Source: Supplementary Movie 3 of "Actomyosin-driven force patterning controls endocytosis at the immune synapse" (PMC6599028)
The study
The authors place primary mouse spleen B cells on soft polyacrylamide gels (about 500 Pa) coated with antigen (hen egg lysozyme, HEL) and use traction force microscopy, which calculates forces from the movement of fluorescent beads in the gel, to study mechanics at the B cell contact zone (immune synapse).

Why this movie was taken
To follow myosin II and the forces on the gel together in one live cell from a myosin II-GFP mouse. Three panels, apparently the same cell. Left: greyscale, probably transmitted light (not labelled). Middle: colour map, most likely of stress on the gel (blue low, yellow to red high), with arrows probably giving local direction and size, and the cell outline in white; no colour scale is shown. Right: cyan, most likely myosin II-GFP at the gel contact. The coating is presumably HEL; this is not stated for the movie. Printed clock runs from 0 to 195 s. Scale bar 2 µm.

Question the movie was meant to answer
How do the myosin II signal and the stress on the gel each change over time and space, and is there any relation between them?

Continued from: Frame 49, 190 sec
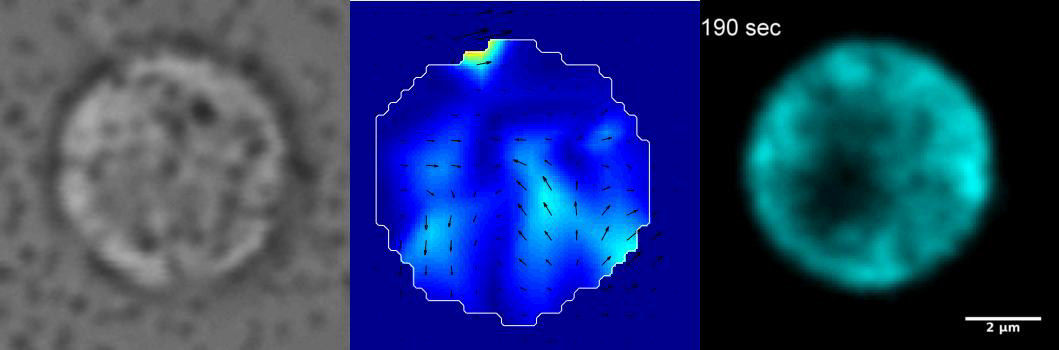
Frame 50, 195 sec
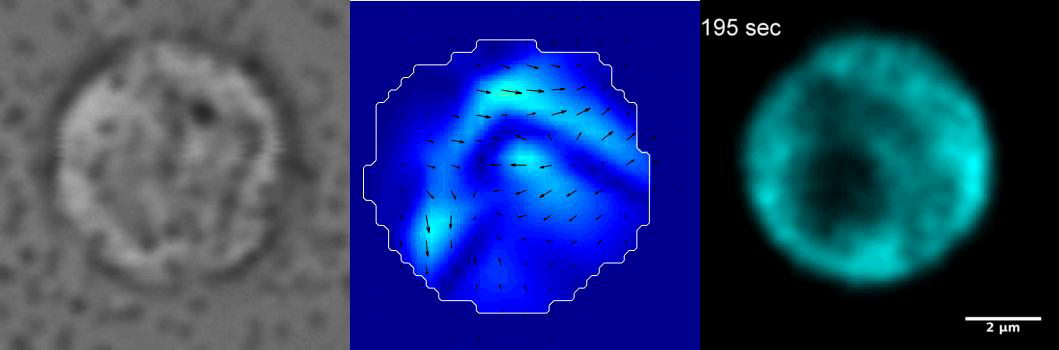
The B cell ends the movie engaged but uncoordinated: its traction rearranges within 5 s without building a third contraction. A new band along the upper contact pulls sideways and then outward toward the myosin-rich flank, while an interior focus pulls the opposite way. These fields converge only at one end; farther along they run antiparallel or diverge, more like shear than the shared centre of both contractions. Separate actin patches may be dragging weakly on the gel, though drift or reconstruction error could contribute at such low stress. The outward edge patch has vanished again, as expected of an artefact.

Myosin II stays dense at that flank and gathers in a clump at the lower rim, yet the gel under the clump bears little stress. The central contact is at its emptiest and the footprint at its widest, just over 40% above its minimum at 135 s, the opposite of the contracted state. Across the movie, myosin filled the centre as traction rose and left it as traction fell, in both contractions, but its abundance at any one spot predicted force poorly; activation, actin connection and antigen coupling probably decide where the gel is loaded. The total signal ends about where it began, so bleaching does not explain these changes.

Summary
A B cell pulls on antigen through an actin network that myosin II contracts, probably anchored to the gel by antigen-bound BCRs. The cell was already attached at 0 s, with patchy stress and a broad peripheral band of myosin II. An isolated pull at 20 s and a two-sided pulse at 25 s led into the first contraction: by 40 s traction pointed inward from nearly all sides, and it broke up by 55–60 s. Stress was low at 70 s while myosin formed a rim crescent. Another isolated pull at 80 s preceded the second contraction, which was coordinated by 95 s, strongest at 110–115 s, and unwound in stages. Inward pulling persisted at 150 s, became one-sided at 165 s and was nearly gone by 180 s. Only weak, uncoordinated stress remained at 195 s. In each contraction myosin II shifted from a rim-rich to a centre-rich pattern and then back. The myosin footprint shrank by about a tenth around the first contraction, to almost 30% below its early area by 135 s, and then re-spread fully. Force was therefore released without detachment of the cell, probably through actin turnover, motor inactivation or bond rupture.

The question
The movie answers in part: motor and force are linked in time, but not point by point in space. Average stress is pulsatile, with peaks at 40–50 and 100–115 s. Myosin II signal in the central contact follows it closely (correlation about 0.9, best with no delay at the 5 s sampling), rising by two-thirds in the first contraction and almost 80% in the second while the rim stays level or dims. Total signal ends where it began, so bleaching does not explain this. Within single frames, bright myosin and high stress match poorly: they overlap fairly well at 115 s, but bright rim myosin overlies weak stress at 75 and 195 s. Traction forms a ring around the motor-filled centre, as expected if central motors pull through actin on more peripheral anchorages. This is one cell with two contractions, so it cannot show cause; a companion recording of a myosin II-knockout B cell, which barely strains its gel, supports a requirement for the motor.

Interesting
1. Isolated pulls precede both contractions (20 and 80 s). One anchorage might trigger wider contraction, but pulls at 165–175 s led to none. Confidence: low. Test: map events in many cells while imaging calcium and actin.

2. Dense rim myosin bears little stress at 70–80 s while the contact slides about 0.2 µm away from it, so motors may be poorly anchored, inactive or assembling for a later pull. In other B cells active myosin II lies beside, not on, the main actin structures (PMC6917489). Confidence: high for the mismatch, low for its cause. Test: image F-actin, BCR and a myosin activity reporter with traction.

3. The myosin-poor zones fill at both contractions (by 40 and 90 s, the second just before the main rise in force) and reopen afterwards. Actin flow at the 1–3 µm per minute seen on glass (PMC9142150) is probably too slow to do this alone, so local assembly, a moving organelle, or cortex pressed into focus may contribute. Confidence: high for the change, low for its cause. Test: TIRF imaging of actin and myosin with membrane, nuclear and lysosomal markers, with and without para-nitroblebbistatin, which tolerates blue light.

